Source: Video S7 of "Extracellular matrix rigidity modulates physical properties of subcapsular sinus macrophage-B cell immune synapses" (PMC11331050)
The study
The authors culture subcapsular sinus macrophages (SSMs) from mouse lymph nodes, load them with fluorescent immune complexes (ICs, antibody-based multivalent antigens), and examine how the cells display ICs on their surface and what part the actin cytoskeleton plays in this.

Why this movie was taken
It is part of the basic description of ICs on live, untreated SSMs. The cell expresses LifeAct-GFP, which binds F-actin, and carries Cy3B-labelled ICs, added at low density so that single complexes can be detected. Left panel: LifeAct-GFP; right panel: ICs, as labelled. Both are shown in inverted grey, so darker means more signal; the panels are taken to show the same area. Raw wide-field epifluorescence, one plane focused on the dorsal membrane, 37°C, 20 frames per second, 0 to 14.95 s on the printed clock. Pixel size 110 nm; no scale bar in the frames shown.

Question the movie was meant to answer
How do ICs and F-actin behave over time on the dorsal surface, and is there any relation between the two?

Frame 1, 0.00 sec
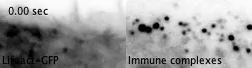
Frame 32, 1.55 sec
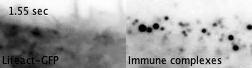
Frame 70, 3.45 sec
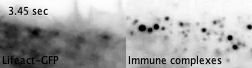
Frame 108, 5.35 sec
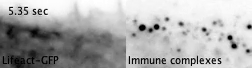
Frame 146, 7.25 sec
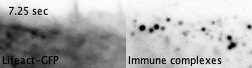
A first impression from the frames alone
One faint IC travels with its own actin punctum through drifts, a turn and jumps. Seen: the IC and punctum stay within about 0.5 µm for some 9 s. They drift together early, the punctum changes side around the turn near 2.6-3.0 s, and they jump together at 5.0-5.4 and 8.4-9.0 s, often with actin trailing. Nearby large ICs do nothing comparable. Inference: this may be an IC-bearing vesicle pushed by a small actin comet, or a surface IC tethered to a moving actin structure. A macrophage thought to keep antigen on its surface would then have a separate, actin-linked route for a minority of ICs. The change of side argues against a fixed channel offset.

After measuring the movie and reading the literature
One antigen spot jumps with an actin patch
On one lymph-node macrophage, one faint antigen complex stays beside a small patch of actin for about nine seconds and jumps with it, though not through its turn, and the authors already plot this example and describe such antigens as "pushed" by actin.

Part of the claim did not survive testing. The first reader described one faint IC and one actin punctum travelling together through drifts, a turn and jumps. When the windows holding the two jumps are left out, their velocity correlation falls to 0.25, within the time-shifted range. Around the turn (frames 47-92) it is -0.01. Near frames 139-151 the IC makes an excursion alone. Three of 12 tracker settings lose the pair at the 5.2 s jump, where the actin looks like a streak rather than a spot. "Its own punctum" may therefore be patches that dissolve and re-form.

What is seen is closeness and joint jumps, in 1 IC of 25 in one cell. Over frames 1-184 the median separation is 0.33 µm. The whole-track velocity correlation is 0.59, against maxima of 0.25 for 20 other LifeAct spots and 0.43 for 27 time-shifted pairings. LifeAct above background follows this IC more strongly (11.3) than any of the other 24 (at most 5.4), though that test cannot see static actin under still ICs. Actin changes side, with mean offsets from +3.7 to -1.1 px and back, which argues against a pure channel shift. Drift is unlikely because neighbouring spots do not share the motion.

The cause is untested. The correlation peaks at zero lag and separation does not predict the IC's next step. The images cannot place the IC inside or outside the cell. Surface quenching or acid wash and acute Arp2/3 inhibition of this motion are needed and cannot be run here. The proposed separate route for a minority of antigen is not shown. A loosely coupled surface IC is my preferred reading (about 55%), with a vesicle on an actin comet and a chance match at about 20% each.

The example is already in print. The source paper circles this IC in Fig. 3B, plots its two-channel kymograph in Fig. 3E and says mobile ICs appeared to be "pushed" by small dynamic F-actin patches, citing this video. Fig. S8 gives more kymographs from three cells. Fig. 4 shows that depolymerising actin raises IC mobility, so actin also restrains ICs. The authors excluded linear tracks of internalised ICs from the diffusion analysis. The nearest other paper opened, PMC4789268, describes FcγR-IgG clusters driven by polymerising actin during frustrated phagocytosis.

Two other movies were opened. Neither can test the pair: mmc9 has no actin panel, and mmc10 shows drug-stabilised actin with nearly still ICs.

What remains new is a caution: for this one IC the link is intermittent and "pushed" goes beyond the data. Scored low.

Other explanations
1. IC in a vesicle with an actin comet, about 20%. For: actin trails in the second jump. Against: no sustained tail; actin changes side; the path reverses, unlike the linear tracks of internalised ICs that the authors excluded. Surface quenching or acid wash is the needed test and cannot be run here.
2. IC diffusing freely near separate actin spots, matched by chance or by choice of the example, about 20%. For: correlation rests on the jumps, 1 IC of 25. Against: whole-track correlation above 20 neighbour spots and 27 time shifts.
3. Bleed-through, drift or fixed channel offset, about 5%. One large IC (contrast 79) has LifeAct contrast -0.5, but the other 3 of 4 checked lie on actin (10-18) and are not informative; neighbouring spots do not share the motion; the offset changes sign. A small constant offset is not excluded: no bead registration was found.
4. Several puncta taken for one: not exclusive with the above, about 50% at the 5.2 s jump.

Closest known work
PMC11331050 (source, opened): same movie and same IC, described as pushed by or linked to actin. Left as new: only the statistics, the change of side and the uncoupled stretches.
PMC4789268 (opened): FcγR-IgG microclusters in LifeAct-GFP macrophages, described as first driven forward by polymerising actin and then moved inward. Same receptor class and actin-linked motion; differs in being frustrated phagocytosis on a bilayer, not single ICs on a dorsal surface.
PMC6978525 and PMC5379948 (abstract openings only, not opened): actin nucleators and BCR mobility; FcγRI nanoclusters and actin.

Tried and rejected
- Velocity correlation without the jumps: not above null.
- Heavier smoothing with a wider search: track lost (3 of 12).
- Separation predicting the next step: no different from null.
- Lead or lag: zero lag; 0.52 and 0.31 at -3 and +3 frames.
- Panel cross-correlation for registration: weak and flat, not usable.
- IC-centred LifeAct without removing static actin: translated paths reach 31.9 against 13.4 here, so not informative.
- "Exceeds its own null" as a criterion: 9 of 25 here and 12 of 31 in mmc10 pass, too permissive.
- Actin burst near a large IC, frames 287-299: the IC did not respond; outside the claim.

